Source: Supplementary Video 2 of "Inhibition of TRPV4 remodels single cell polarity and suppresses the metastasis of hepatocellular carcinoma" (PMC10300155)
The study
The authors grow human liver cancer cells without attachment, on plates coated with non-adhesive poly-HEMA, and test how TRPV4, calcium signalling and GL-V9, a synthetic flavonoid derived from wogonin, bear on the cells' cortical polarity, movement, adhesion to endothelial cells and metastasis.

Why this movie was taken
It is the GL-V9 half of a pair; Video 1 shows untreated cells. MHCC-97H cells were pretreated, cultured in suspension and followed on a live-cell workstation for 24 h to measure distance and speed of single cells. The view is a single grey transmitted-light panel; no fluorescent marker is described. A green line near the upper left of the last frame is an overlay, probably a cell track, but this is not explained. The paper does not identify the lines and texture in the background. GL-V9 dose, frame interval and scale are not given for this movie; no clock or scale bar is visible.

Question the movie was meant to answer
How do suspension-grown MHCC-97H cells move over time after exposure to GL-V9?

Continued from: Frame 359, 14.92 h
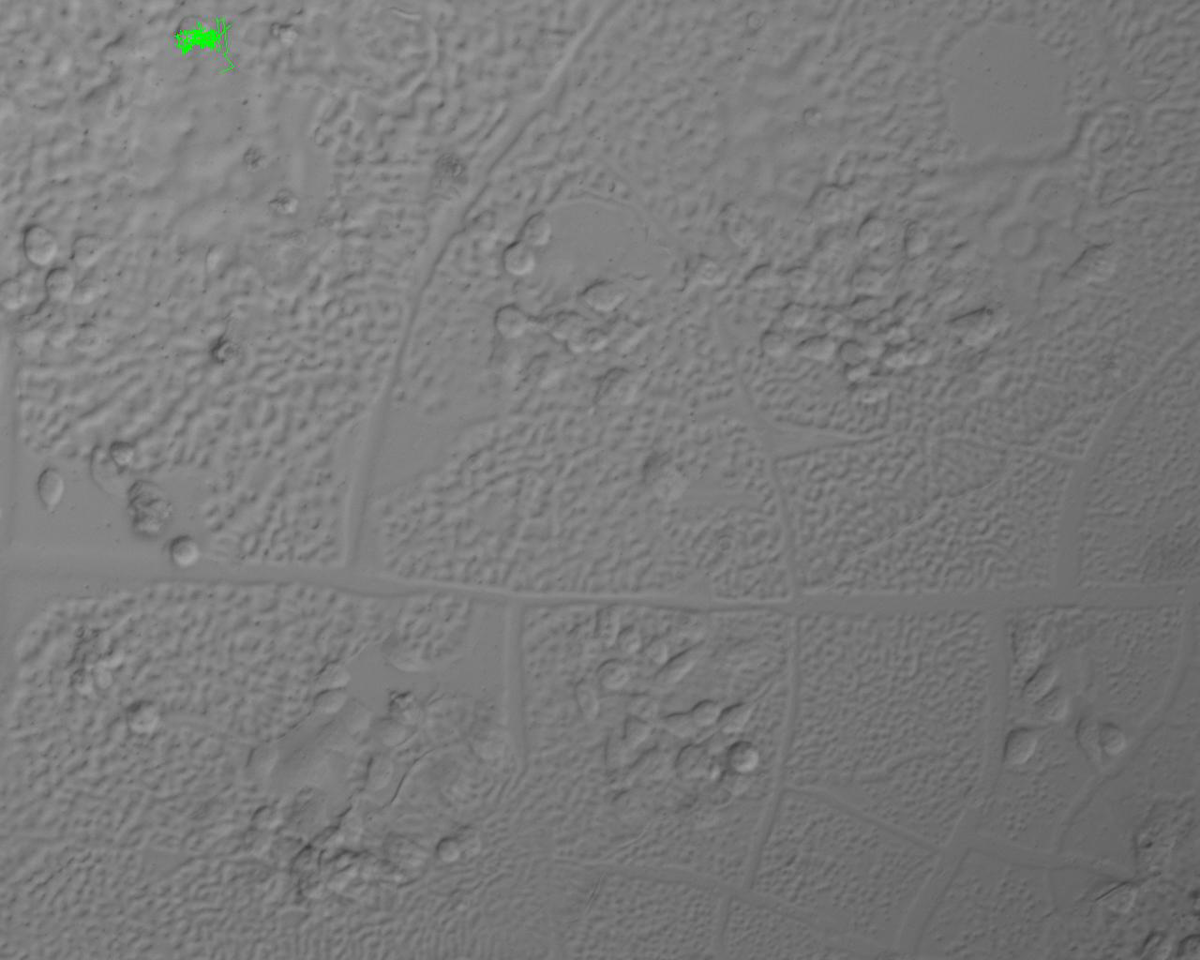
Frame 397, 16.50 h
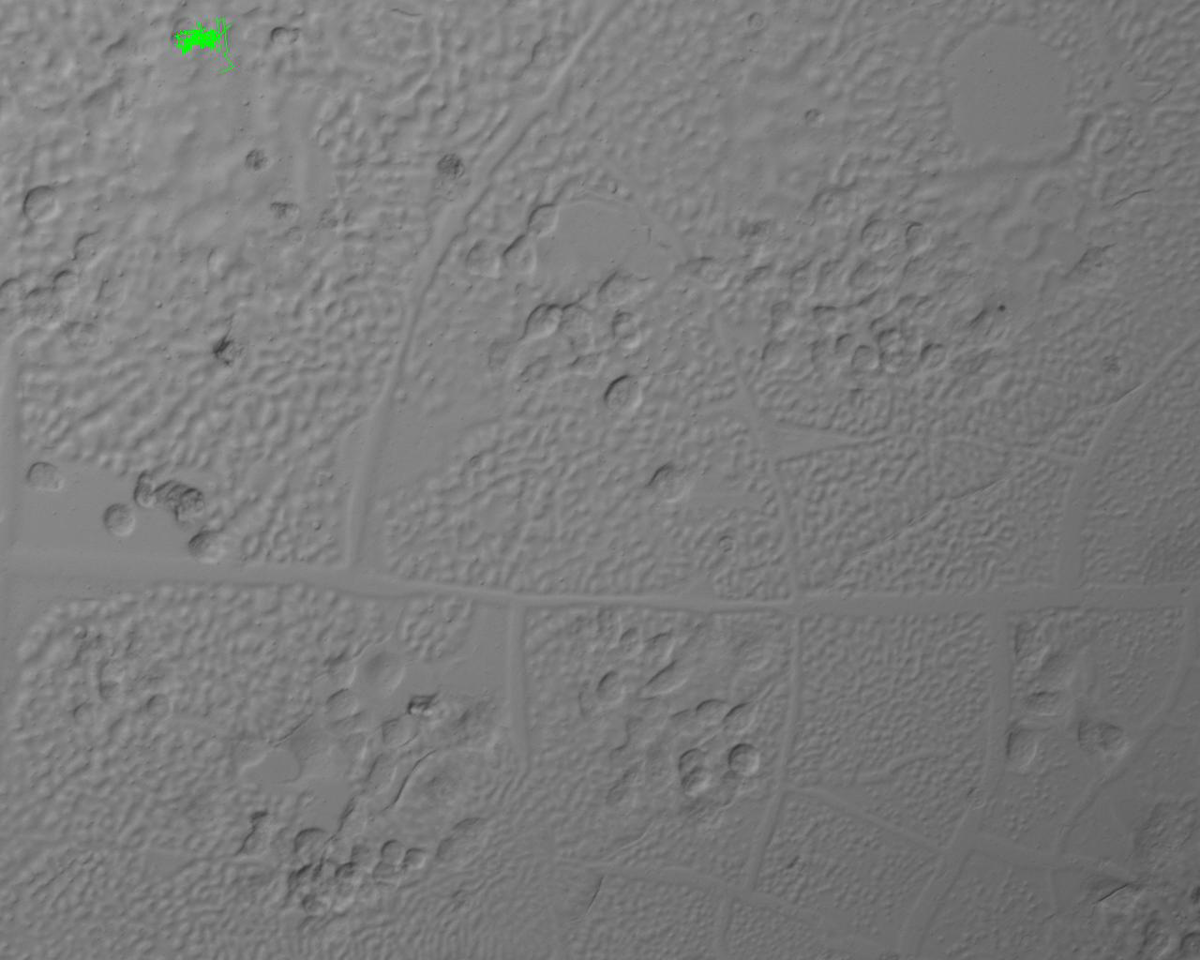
MHCC-97H cells are losing their hold on the lower-left smooth patch, while others divide nearby. The streaky sheet stays broad until about 15.96 h, then breaks up by 16.50 h, leaving sharper edges and clearer bare areas. A pale, low-relief cell at the patch's upper edge moves into the open area from about 15.7 h and becomes a round disc. Both changes fit weak adhesions yielding to actomyosin tension, although a late focus shift exaggerates the contrast.

Within that cluster a sphere elongates at 16.12 h, furrows and is a pair by 16.21 h. In the upper central cluster another sphere becomes two bodies between 16.42 and 16.58 h. Cytokinesis explains both. A much larger cell at the lower-left patch edge rounds up by 16.04 h and stays whole.

In the left trio, the lone oval cell is round by about 15.7 h, then looks lumpy from 16.3 h, perhaps blebbing or early damage. A smooth sphere rests against the wrinkled body until about 16.25 h, then separates, while that body turns darker and more compact, supporting death with shrinkage over swelling. Below the upper central cluster, an angular cell becomes a clear sphere; rounding alone does not show mitosis. The unchanged track gives no motility evidence.

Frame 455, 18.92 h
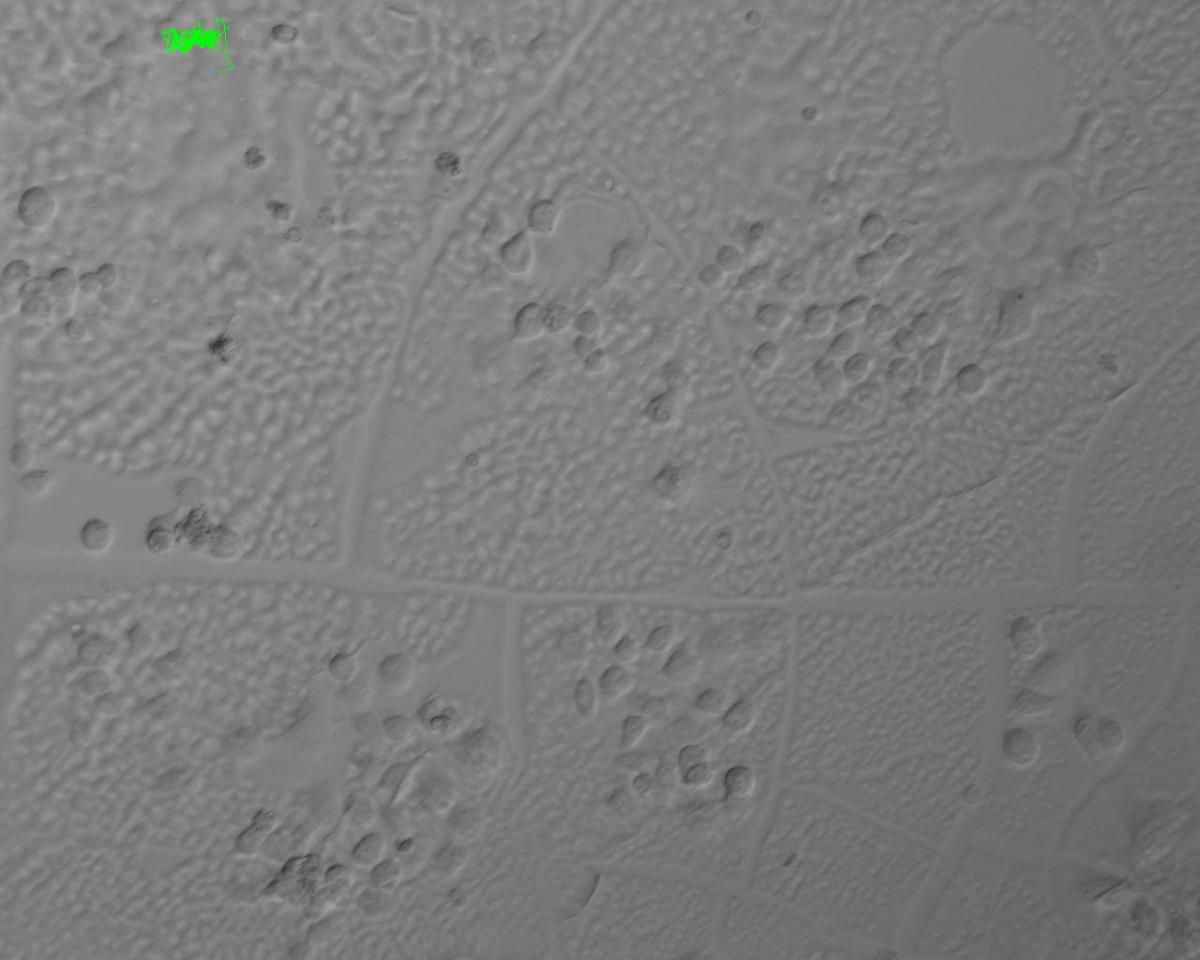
MHCC-97H cells divide in nearly every group, so proliferation as well as separation is changing these clusters. The clear sphere below the upper central cluster cleaves at about 17.1 h, and the angular cell that rounded there was therefore entering mitosis; its lower daughter later looks rough. Beside the same cluster, other spheres become pairs at 17.21 and 18.21 h. Two spheres in the leftmost aggregate divide at about 17.65 and 17.71 h. The large rounded cell at the lower-left patch breaks into several lobes at about 16.55 h, either multipolar division or blebbing.

The lone cell left of the wrinkled body is smooth and round again until 17.50 h, irregular at 17.67 h and two or more touching bodies by 17.75 h; two then remain. Division fits best, so its earlier lumpiness was not early death, though the irregular stage allows fragmentation.

The dark, wrinkled group drifts into the sphere below it by about 17.3 h and bunches up, its smooth end cell coming along; passive rolling and renewed sticking could do this. The upper right cluster shows discrete spheres from 17.7 h, though sharper focus helps. The track widens late by less than a cell diameter, so motion remains local.

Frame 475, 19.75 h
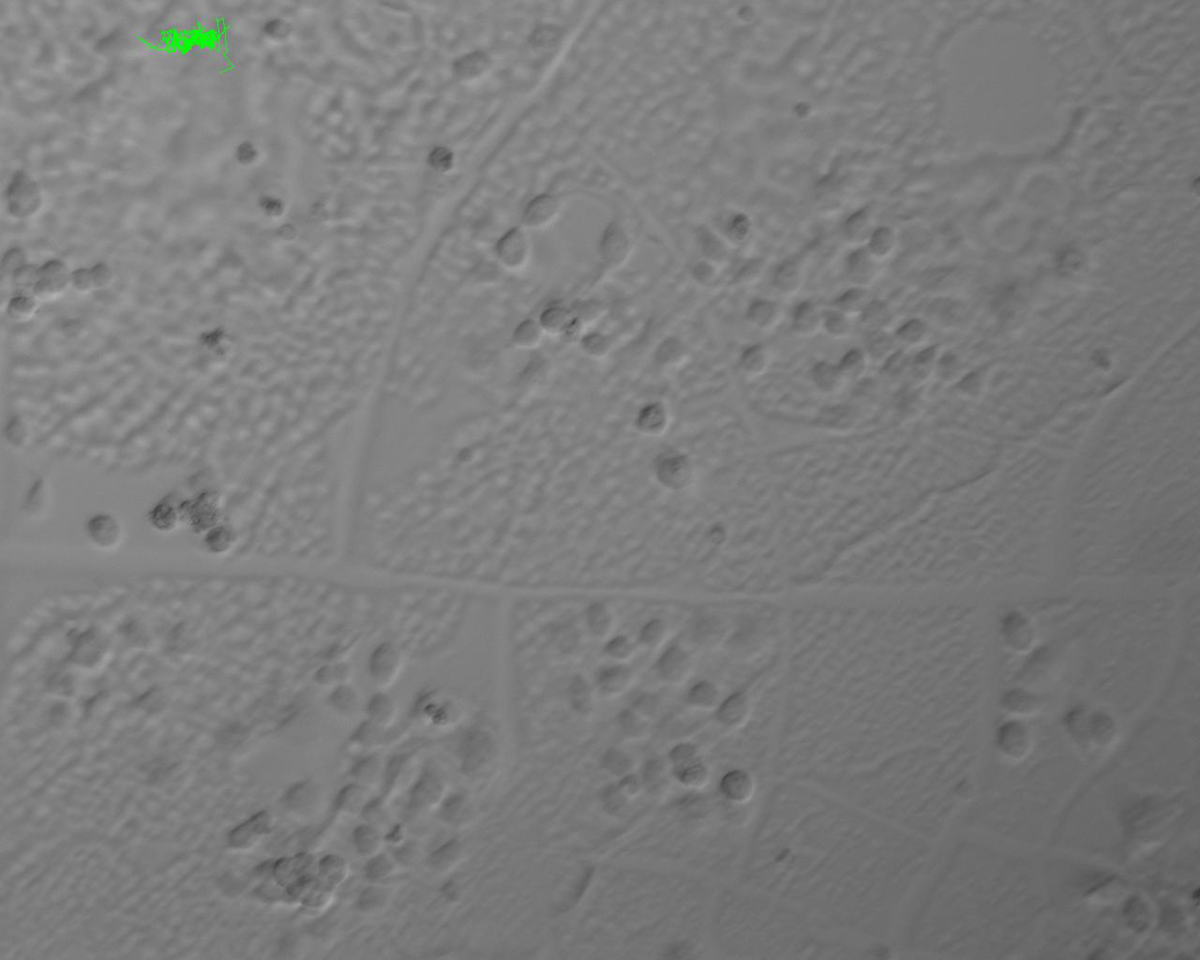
One MHCC-97H cell clearly divides beside the upper right cluster, while another on the lower-left patch either divides or breaks up. The smooth sphere at the right margin of the upper right cluster is whole at 18.96 h, furrowed at 19.00 h and two separate equal bodies by 19.08 h, so cytokinesis takes only minutes. Near the smooth patch's upper edge, a round cell is lumpy by 19.04 h, lobed by 19.17 h and leaves two small, touching bodies by 19.33 h. The lobed stage and small size of these bodies make apoptotic fragmentation as plausible as division. The single beside it lengthens into an oval, and within the cluster the broad, flat outlines resolve into separate ovals, probably as weak adhesions yield to cortical tension.

In the wrinkled group, the pale sphere at one end looks rough at 19.04 h, then becomes a smaller, darker ball. It could be shrinking as it dies, or rolling into focus. On the smooth strip nearby, an oval cell narrows to a spindle by 19.33 h and stays so, through brief gripping or turning edge-on.

The track gains one late step of a little under a cell diameter, which is not sustained migration.

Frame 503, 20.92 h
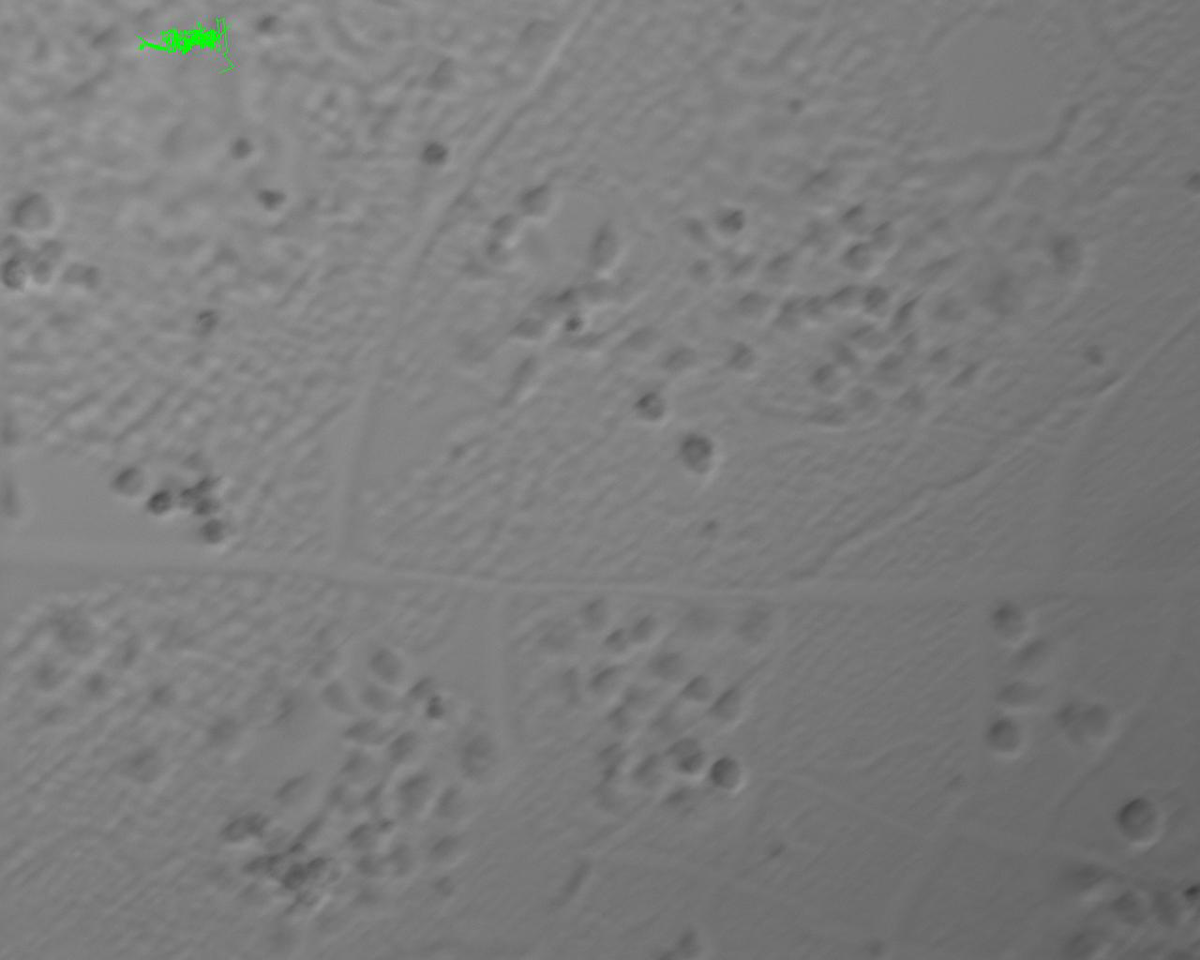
MHCC-97H cells are still switching between spreading and rounding, and one divides. Beside the upper central cluster, a smooth sphere at the patch edge is whole at 20.12 h and two touching bodies of about half its size by 20.17 h. Replacement within one frame interval, after a smooth spherical stage, fits cytokinesis better than fragmentation or a hidden neighbour. Neighbours there become more angular, perhaps gripping again, though softer focus contributes.

In the lower-right group, one spread cell is flat and angular until about 20.58 h, then a large, smooth sphere by 20.67 h. Cortical actomyosin could round it at mitotic entry or as its adhesion fails; in other cells partial loss of adhesion alone can trigger such rounding (PMC10165398), so no daughters means no decision yet.

The sphere beside the wrinkled group closes its gap by about 20.33 h, then shifts around the group's outer cell without a visible protrusion, suggesting rolling along a weak contact. The spindle on the smooth strip broadens and moves away from the group, so its narrow shape was temporary. The track extends only slightly within its old area.

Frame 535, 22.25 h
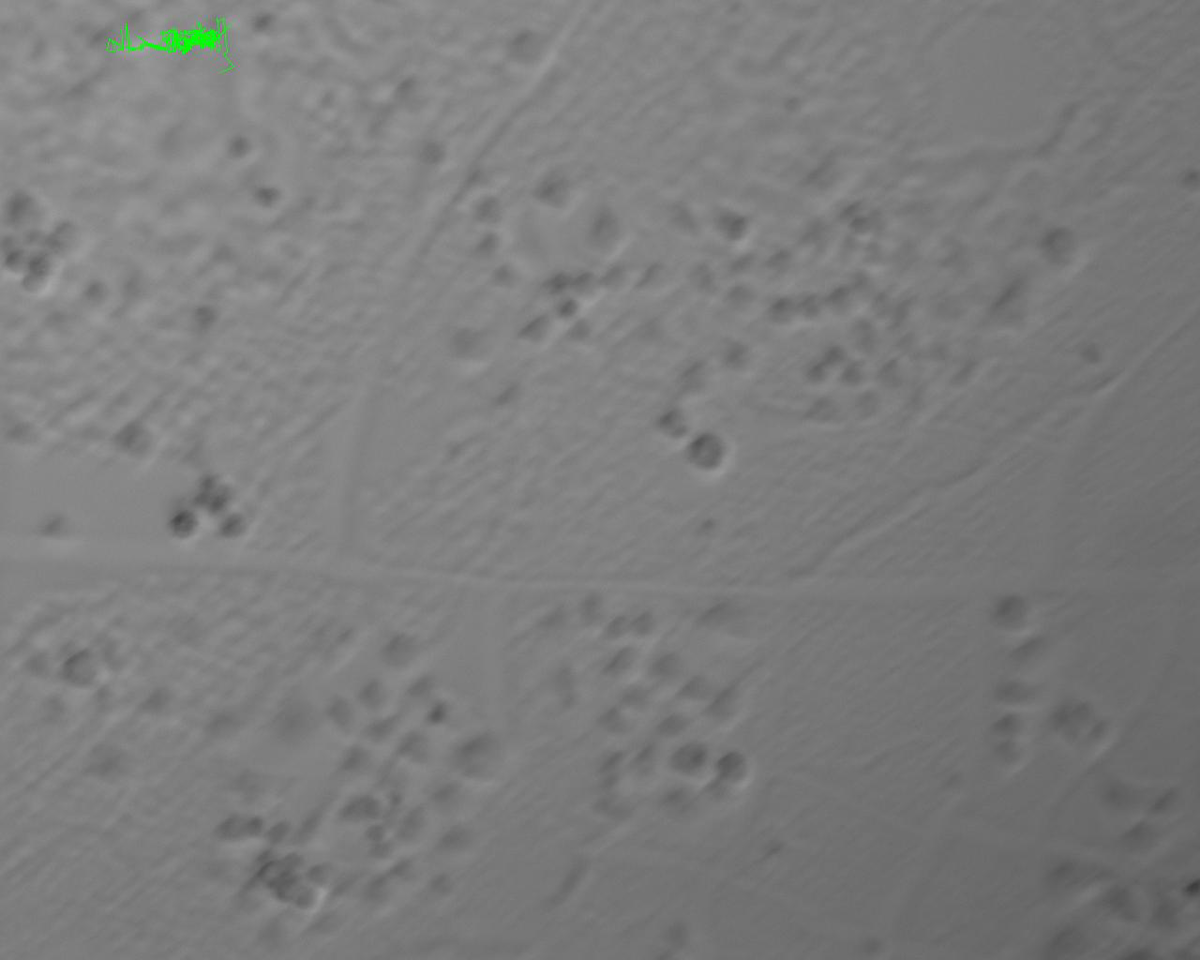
A burst of MHCC-97H divisions occurs, so treated cells still proliferate despite weak anchorage. In the right-hand group, a smooth sphere becomes two touching bodies between 21.54 and 21.58 h, and a member of the nearby doublet probably divides by 21.75 h. In the upper right cluster, spheres give way to pairs at about 21.0, 21.3 and 21.8 h. Soft focus blurs these cells, but the sphere-to-pair order repeats.

In the lower-right group, the cell that rounded quickly is lobed by 21.08 h and leaves three separate, low, angular bodies by about 21.75 h. Rapid rounding, simultaneous lobes and regripping fit a three-way mitotic division of a large cell, which tumour cells can undergo and survive (PMC13325660); a neighbour or fragmentation could also supply the third body.

The wrinkled group packs tighter as its dark end ball is drawn in, while the smooth sphere beside it moves away onto the textured coating; their contact was weak. The small cell on the smooth strip reverses and advances toward the group, by crawling or drift. The track extends about one cell diameter beyond its old area, but abrupt jumps off its line, in soft focus, look more like tracking error than migration.

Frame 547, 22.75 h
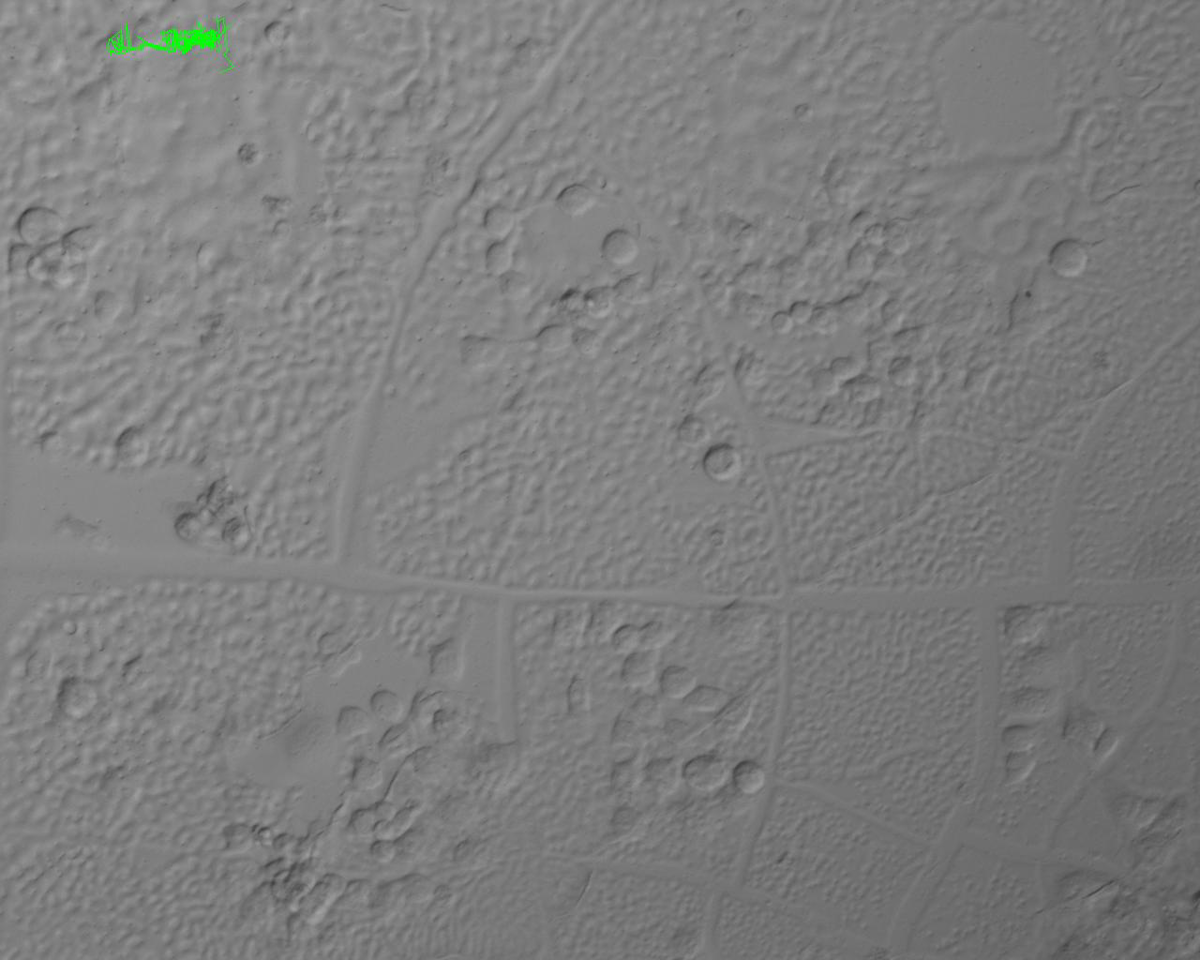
Most MHCC-97H cells change little; a focus shift between 22.58 and 22.67 h mainly reveals how differently they are held. One real change precedes it: on the smooth patch beside the upper central cluster, an elongated cell becomes a smooth sphere by 22.50 h, from mitotic entry or failing adhesion. In the wrinkled group, two smooth, round cells sit against a ragged, collapsed body, so the dark end ball I suspected of shrinking as it died is probably an intact cell whose darkness was partly defocus.

Angular, ridged cells in the lower-right group and a thin, streaky body on the lower-left smooth patch are consistent with substrate grip, probably by actin-driven spreading where the coating is missing. Near the upper central cluster, an angular cell seems to reach a neighbour through a thin process, though a coating crease could look similar.

The body on the smooth strip keeps moving slowly toward the wrinkled group and proves flat and ragged, so it may be a weakly spread, crawling cell or a drifting fragment. The two bodies in the right-hand group stay together, as recent daughters might. The track thickens around its latest outlying position: renewed local jitter rather than sustained travel.

